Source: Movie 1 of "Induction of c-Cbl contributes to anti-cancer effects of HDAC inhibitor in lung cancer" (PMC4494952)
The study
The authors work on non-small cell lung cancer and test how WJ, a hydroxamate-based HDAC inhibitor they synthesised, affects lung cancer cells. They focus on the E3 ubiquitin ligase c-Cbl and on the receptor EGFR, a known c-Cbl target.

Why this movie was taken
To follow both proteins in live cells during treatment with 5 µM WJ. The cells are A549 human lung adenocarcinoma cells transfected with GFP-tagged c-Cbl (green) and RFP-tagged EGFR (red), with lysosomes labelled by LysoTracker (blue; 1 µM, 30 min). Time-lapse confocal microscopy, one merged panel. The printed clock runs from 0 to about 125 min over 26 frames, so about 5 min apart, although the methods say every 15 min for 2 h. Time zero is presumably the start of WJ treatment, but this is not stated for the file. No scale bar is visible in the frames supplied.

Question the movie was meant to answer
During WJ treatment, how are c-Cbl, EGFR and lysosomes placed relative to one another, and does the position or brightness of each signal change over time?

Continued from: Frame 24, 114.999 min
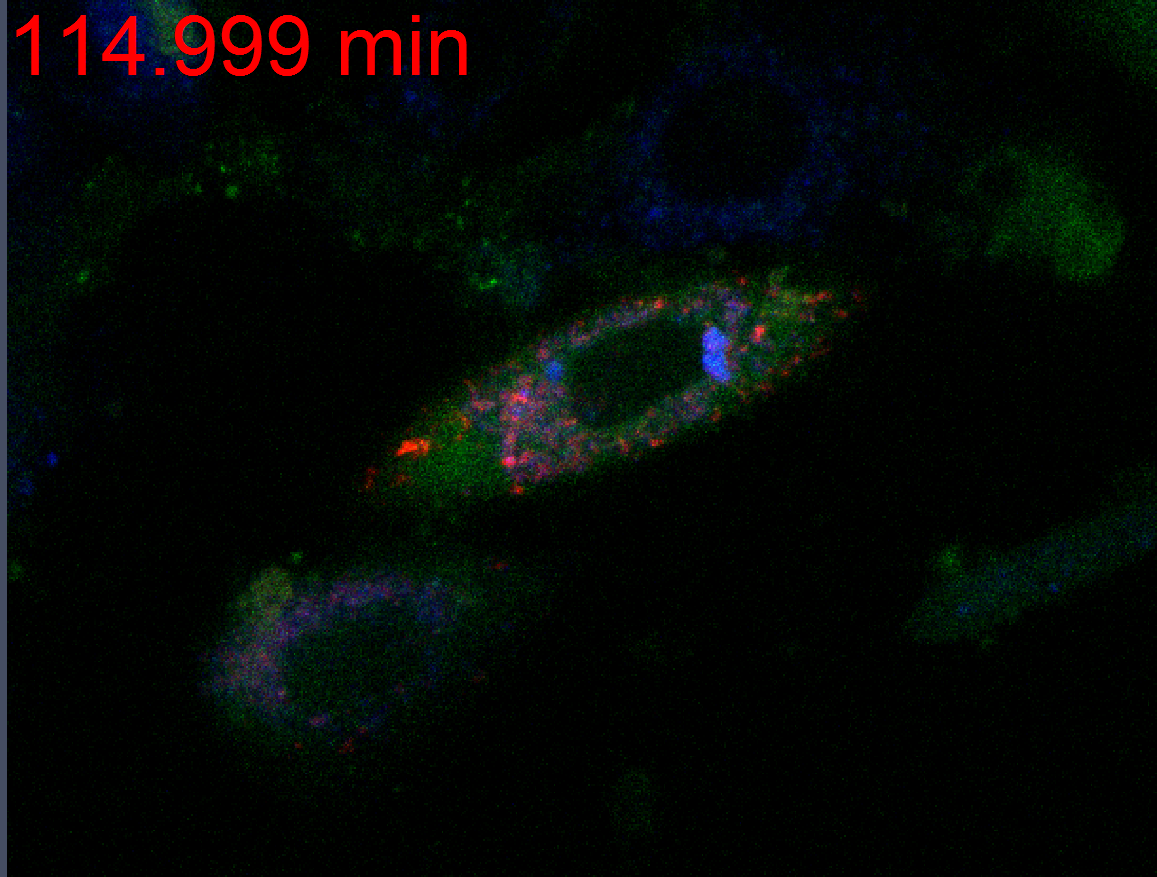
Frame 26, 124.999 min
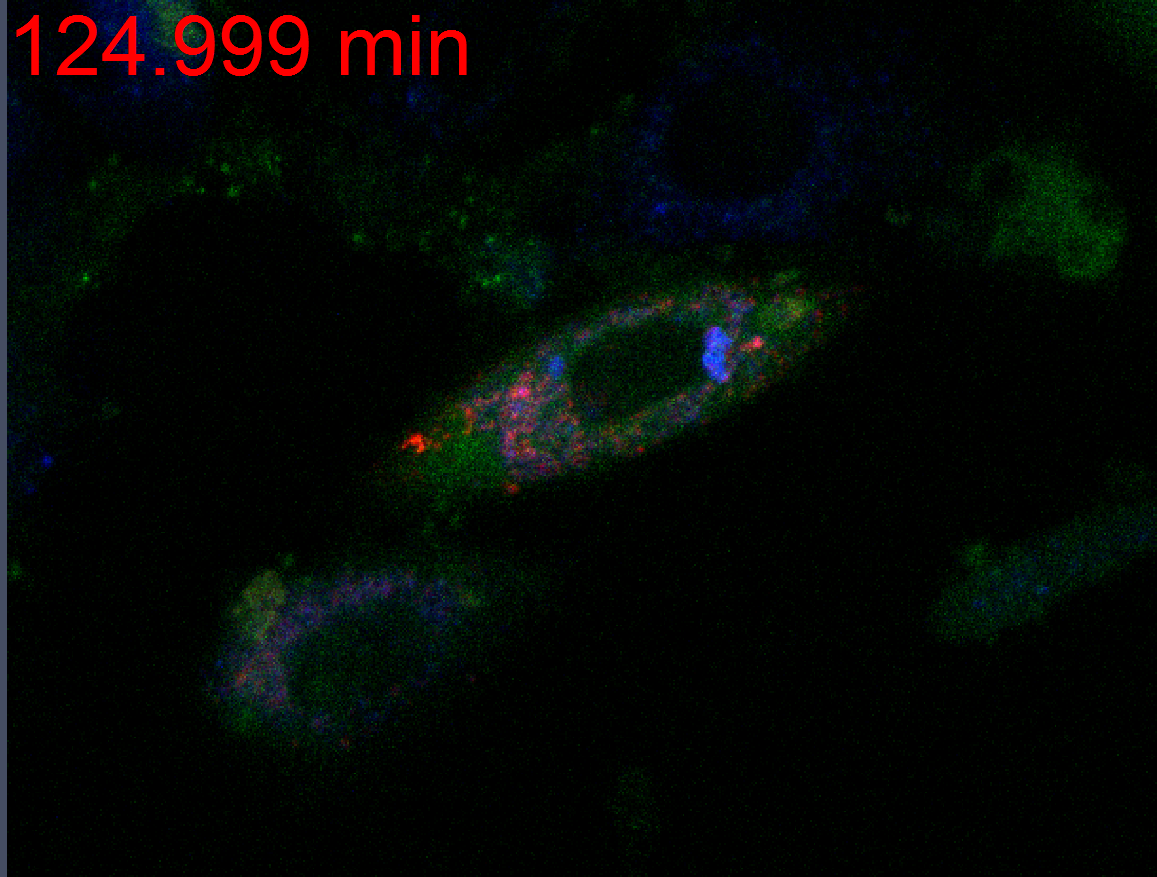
The central cell stays nearly still, its nucleus almost fixed and its main tip EGFR cluster tighter and only slightly farther inward. The faint EGFR puncta beyond that cluster largely vanish by 120 min, and EGFR puncta also fade at the opposite end. All three signals dip together at 120 min, so such quick loss of non-lysosomal puncta fits movement or a focal shift better than degradation, though bleaching could add. Small c-Cbl spots also become sharp in the narrow gap to the neighbour below, along a faint strand between the two cells, and have no EGFR on them.

One bright EGFR punctum persists beside the large LysoTracker-rich body without clearly merging, and perinuclear overlap continues without an obvious gain. c-Cbl stays diffuse behind the tip. At the other end, a hazy patch shows both c-Cbl and EGFR-channel signal; co-residence or autofluorescence could explain it. The neighbour's thin process withdraws further.

Over two hours, this cell has shortened by nearly a third, most of it in the first hour, and its EGFR has clustered. Two c-Cbl spots lasted an hour or more but overlapped EGFR only briefly before losing contrast in the haze. Neither sustained c-Cbl–EGFR association nor clear net lysosomal delivery is visible. Without an untreated control, none of this can be assigned to WJ.

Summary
EGFR signalling normally ends when c-Cbl ubiquitinates activated receptor, sending it through endosomes to acidic lysosomes. At 0 min the central A549 cell already held most of its visible EGFR in internal puncta. Many overlapped perinuclear lysosomes, while those near the tapered end lacked LysoTracker. c-Cbl was mainly diffuse, with two compact spots near that end. These brightened at 10 min, as did spots in neighbours with little EGFR, and travelled inward with the cell. One coincided with an EGFR punctum at 35 min and was separate by 45 min. Both were still distinct at 60 min, after which they faded into the c-Cbl haze.

The cell withdrew its tapered end from the first 10 min, most abruptly between 15 and 20 min, then ever more slowly. It lost about a quarter of its length by 55 min and changed little afterwards, while its nucleus also shrank in outline. Tip EGFR was carried inward and then packed into a bar by 95 min and a compact cluster by 125 min, still without LysoTracker. Crowding or fusion of endosomes probably explains this better than new receptor. EGFR and perinuclear LysoTracker both dimmed, and LysoTracker fell by more than half in an untransfected neighbour too, so the dimming cannot be read as degradation.

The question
The movie answers the question partly. EGFR overlaps perinuclear lysosomes from 0 to 125 min without a gain: about three-quarters of the brightest EGFR signal coincides with LysoTracker-rich areas at both ends of the movie. Tip EGFR stays non-lysosomal as it moves inward and compacts (20, 55, 95 and 125 min). c-Cbl is mostly diffuse; its two spots are long-lived but overlap EGFR closely only briefly (35 min), and the haze behind the tip strengthens by 55 min as the cell shortens. Perinuclear LysoTracker fades clearly and EGFR more unevenly, but bleaching and focus are uncontrolled. Sustained c-Cbl–EGFR association and net lysosomal delivery are not shown, and without an untreated control no change can be assigned to WJ.

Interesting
1. The large LysoTracker-rich body beside the nucleus still looks bright at the end, while surrounding lysosomes dim. It sits at the display maximum, which hides much of any loss, and its maximally bright area shrinks to about a third. It also holds EGFR-channel signal from the start. It could be a lysosome cluster or an enlarged lysosome holding more dye; retained acidity is not shown. Unsaturated imaging, ratiometric pH imaging, LAMP1 labelling and a dye-bleaching control would test this.

2. The central cell, the lower neighbour and another neighbour's thin process with no obvious EGFR all withdraw, on different schedules. Motility, phototoxicity or WJ-altered adhesion or cytoskeleton could drive this. Retraction is certain, its cause unknown. Vehicle-treated and low-light cells, with actin and focal-adhesion markers, would separate these.

3. Hazy patches with both c-Cbl and EGFR-channel signal occur at one end of the central cell throughout, and stand out in the neighbour below from about 55–60 min as its LysoTracker fades. They could be autofluorescent bodies, blebs or compartments holding both proteins. I have low confidence in co-residence. Untransfected and single-tag controls, z-stacks and correlative electron microscopy would help.

